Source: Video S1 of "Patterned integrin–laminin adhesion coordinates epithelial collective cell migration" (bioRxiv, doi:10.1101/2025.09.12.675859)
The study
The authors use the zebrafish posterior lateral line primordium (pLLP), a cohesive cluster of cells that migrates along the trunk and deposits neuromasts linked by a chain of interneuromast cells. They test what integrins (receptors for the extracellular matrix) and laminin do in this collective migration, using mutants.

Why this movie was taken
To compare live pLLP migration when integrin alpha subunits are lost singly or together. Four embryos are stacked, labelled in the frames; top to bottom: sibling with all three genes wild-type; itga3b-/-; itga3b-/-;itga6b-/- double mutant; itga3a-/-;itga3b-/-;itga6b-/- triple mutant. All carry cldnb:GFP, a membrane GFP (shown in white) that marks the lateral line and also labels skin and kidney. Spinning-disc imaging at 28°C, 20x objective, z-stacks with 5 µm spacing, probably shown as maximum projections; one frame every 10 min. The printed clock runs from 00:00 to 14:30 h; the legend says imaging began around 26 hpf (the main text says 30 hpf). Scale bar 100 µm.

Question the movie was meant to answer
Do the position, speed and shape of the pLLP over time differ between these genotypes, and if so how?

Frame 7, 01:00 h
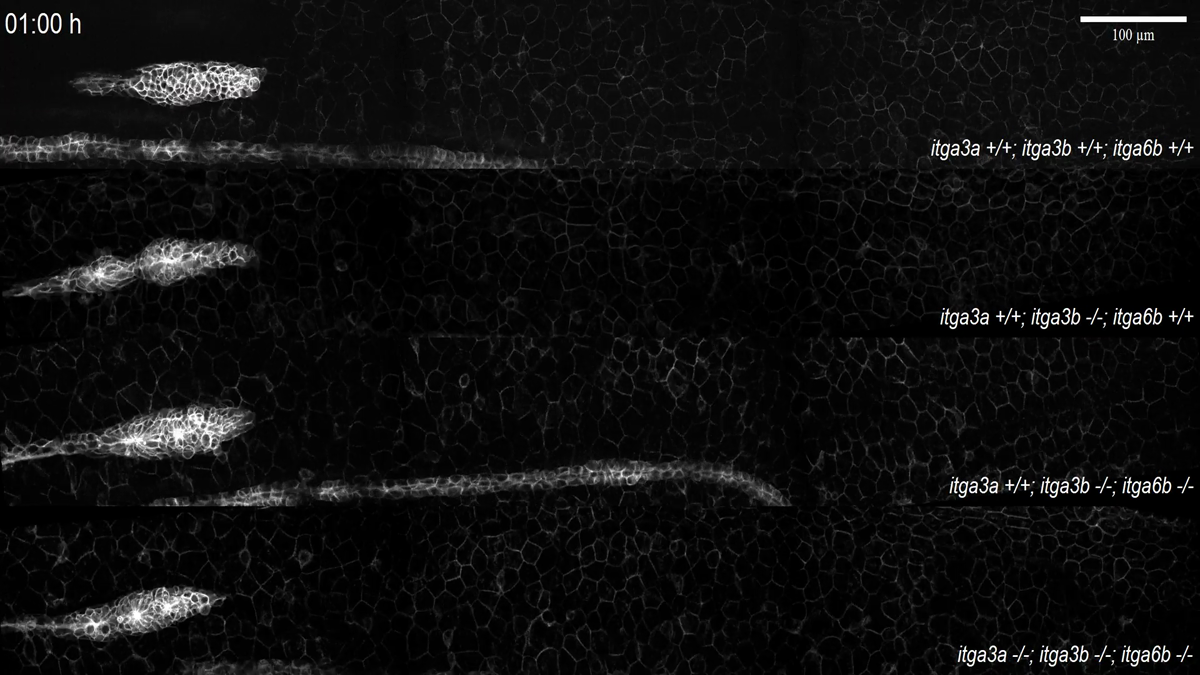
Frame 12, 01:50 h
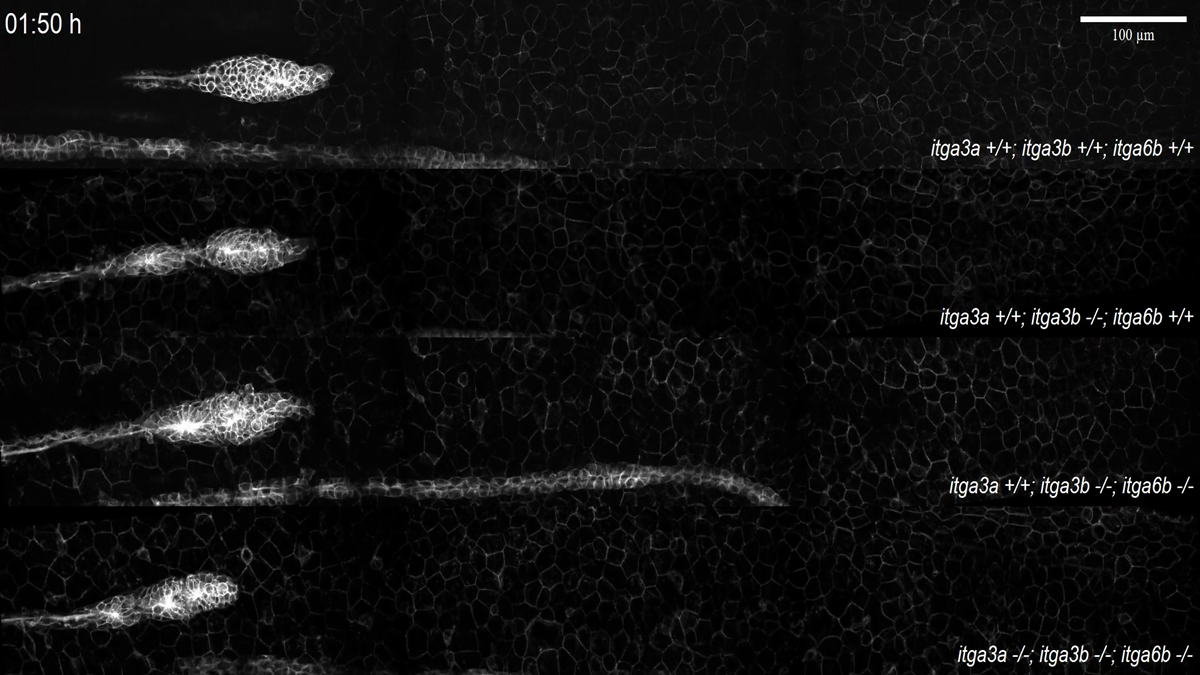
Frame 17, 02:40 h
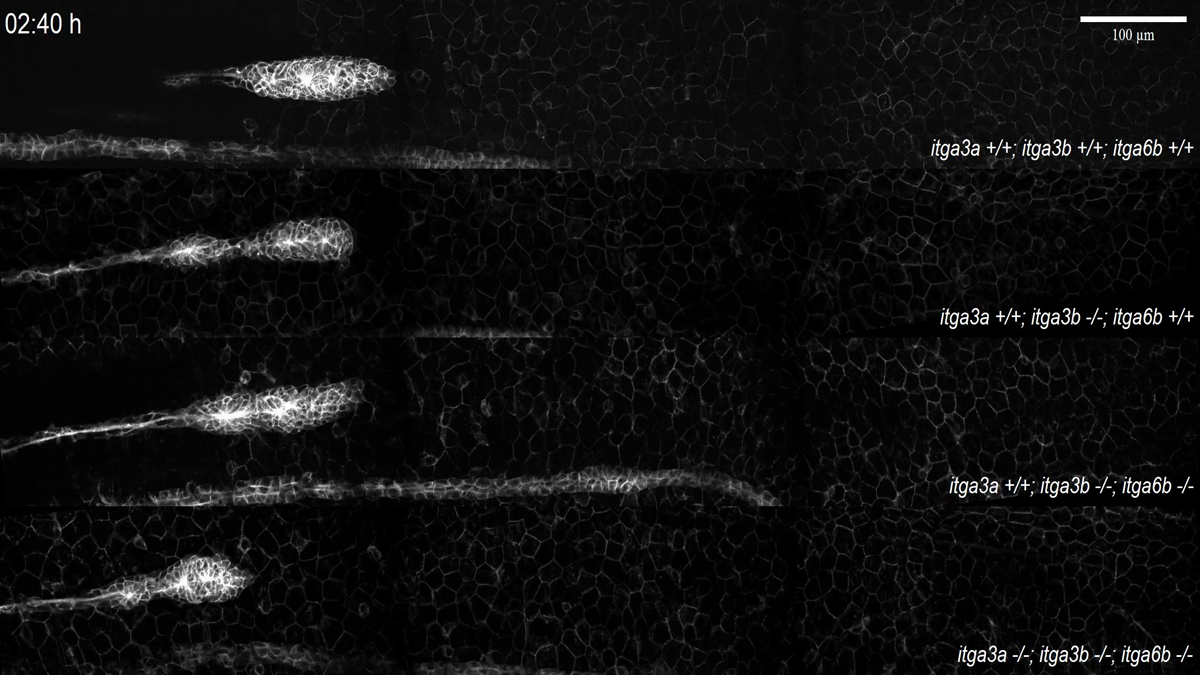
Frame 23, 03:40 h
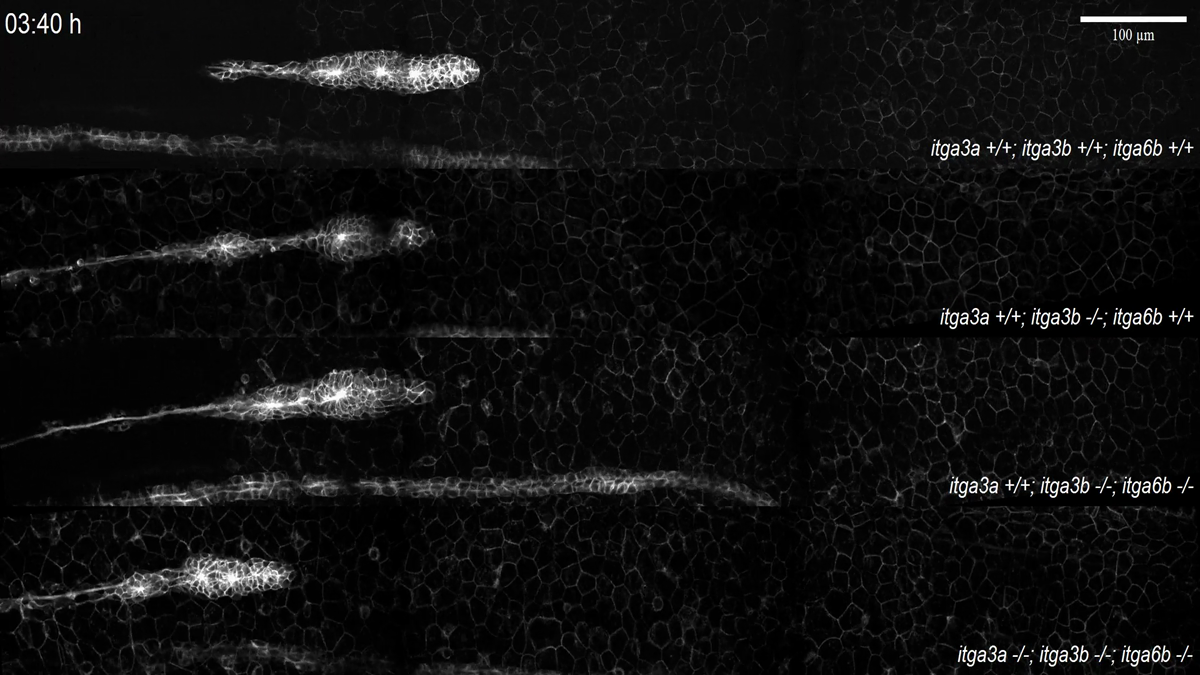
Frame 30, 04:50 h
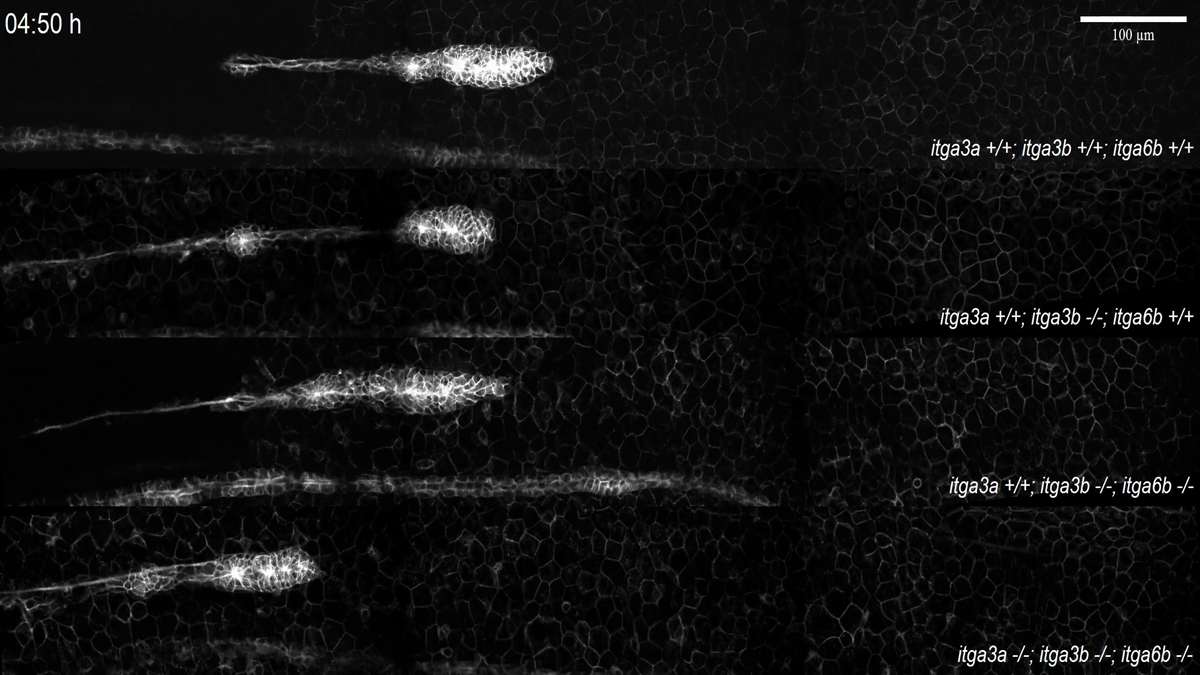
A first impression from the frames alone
Triple mutant moves like an inchworm: front and rear gain ground at different times. Seen: the front nearly stalls around 01:50-02:40, 04:00-04:50 and 06:30-07:20, and again near the end. In several stalls the followers still close up and the body shortens; before or between stalls the tip tapers and the body stretches. There is also a sustained advance from about 07:30 to 11:20. A uniform loss of traction would predict slow but even travel. Inference: remaining adhesions grip intermittently, or leaders and followers depend on different receptors and lose step. The pauses might also be tied to places, such as muscle-segment boundaries rich in matrix, which these frames cannot show.

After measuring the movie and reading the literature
Integrin-less cell cluster pauses, but not like inchworm
In the one fish embryo filmed without three adhesion genes, the migrating sense-organ cluster slows and restarts, but its front and rear were no more out of step than in two normal embryos; whether the pauses are a real mutant trait or normal-sized fluctuations on a slow mover cannot be settled from one embryo.

The claim cannot be properly tested here: it needs many triple mutants, an adhesion reporter and a somite marker, and there is one triple embryo. One of the first reader's two refutation tests also fails to refute it. Scaled to mean speed, two wild types spend 0% and 4% of the time below half speed; the triple spends 19%.

The lateral line primordium is a cohesive cluster that crawls under the skin, leaders ahead and rosettes behind. I tracked the tip and, by template matching, the tissue behind it in four embryos of Video S1 and five of Video S5.

The slow phases are real. The triple averages 29 µm/h but falls to 10-19 in five phases. In the first and deepest stall, tip, middle and follower slow together (10, 12, 8 µm/h); a narrow tongue then shoots forward from a rounded body (42 against 20 and 15). Only two or three of the five phases show a slow front with a body catching up. The third lies beside a dim tile seam, where 6 of 8 other embryos also show an apparent speed rise, so its size is not trustworthy.

Loss of step between front and rear is not shown. Tip-follower correlation is 0.26 in the triple, against -0.25 and 0.31 in the two wild types; length fluctuation is 5.5 µm, against 5.4 and 6.7, and this holds at four detrending scales. The body follows the tip after a delay in 7 of 8 other embryos, including both wild types. If wild-type fluctuations are added to the triple's mean speed, 10% and 13% of time falls below 15 µm/h, against 14% for the triple. So the two ways of scaling disagree: fluctuations that keep their absolute size explain the pauses, fluctuations that shrink with speed do not.

Several measures keep the mutant explanation alive. Relative to mean speed, tip-body speed differences are the largest of nine embryos, and the tip-to-body delay is the longest. An equally slow lama5;itga6b embryo is smoother, although lama5 and itga6b singles are also smooth.

The source paper tracks only the leading edge and plots pooled speeds. It reports slow pace and a stretched leading region, not pauses in triples. The nearest paper opened describes cycles of migration and stalling after eya1 loss; concertina compression is also published.

Uneven travel is seen in one triple embryo. Its cause, and any receptor split or intermittent grip, is untested.

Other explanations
1. Genotype-specific stick-slip or receptor-split decoupling (about 25%). For: the scaled measures above (0.41, 19% of time, 50 min delay) and tongue-from-rounded-body episodes at f17-20 and f45-50. Against: absolute amplitude and synchrony match 2 of 2 WTs; the deepest stall is whole-body; the fraction rises with the other integrin mutants (itga3b 0.32, itga3b;6b 0.36) although itga3b alone is not slow, n=1 each. Adhesion itself was not imaged.
2. Seam as main cause (about 8%). For: apparent tip-speed rises at x~385 in 6 of 8 other embryos and at x~790 in 5 of 6 that reach it; dim columns there. Against: four of five slow phases lie elsewhere, and two slow lama5;itga6b-type embryos show no jump.
3. Place-tied pauses such as somite borders (about 7%). For: first three stalls at 223-231, 285-299, 346-358 µm, about 60 µm apart. Against: the third is at the seam and none occurs between 358 and 539 µm. No somite marker, so untestable.
4. Neuromast deposition slowing the rear (about 5%). Follower speed drops around deposition, so 'rear' partly measures deposition.

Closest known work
PMC11459259 (passages opened), the nearest: eya1-deficient primordia 'undergo cycles of migration and stalling' at 14 µm/h, WT constant about 80 µm/h. Same saltatory slow travel; cause is ackr3b loss, with U-turns. Left as new: only that one integrin triple mutant also travels unevenly.
PMC12190344 (passages opened): PIV; slowing leaders gives concertina-like compression, slowing trailers gives stretch. Same front/rear mechanics; chemokine and PP1 manipulations.
PMC13286361 (passages opened): published version of the source; slower 'throughout the entire migration process'; no front/rear timing in triples in the passages read.
PMC7688310 (passages opened): skin removal stalls the primordium; leaders look stretched again as it resumes.
PMC13405218: not opened (published version of PMC12190344).

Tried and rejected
First edge trackers lost the primordium at the seam or at neuromasts in several embryos; replaced by a path-guided tracker checked on kymographs. The 0-40 px window drops out at seams, so mid and follower windows were used. Front taper versus tip speed is not specific (triple -0.49; WT -0.32, itga3b -0.42, S5 itga6b -0.59). Corrected from my first draft: the delay is not in all 5 S5 embryos (lama5 single has none), and the graft that kept the triple's own trend was partly circular, so a constant-mean graft and a multiplicative scaling were added; the second went against me. Limits: windows follow a smoothed tip path, not fixed cells; 10 min frames; one embryo per genotype except two WTs. Not possible here: more triples, adhesion reporter, somite marker, transplants.

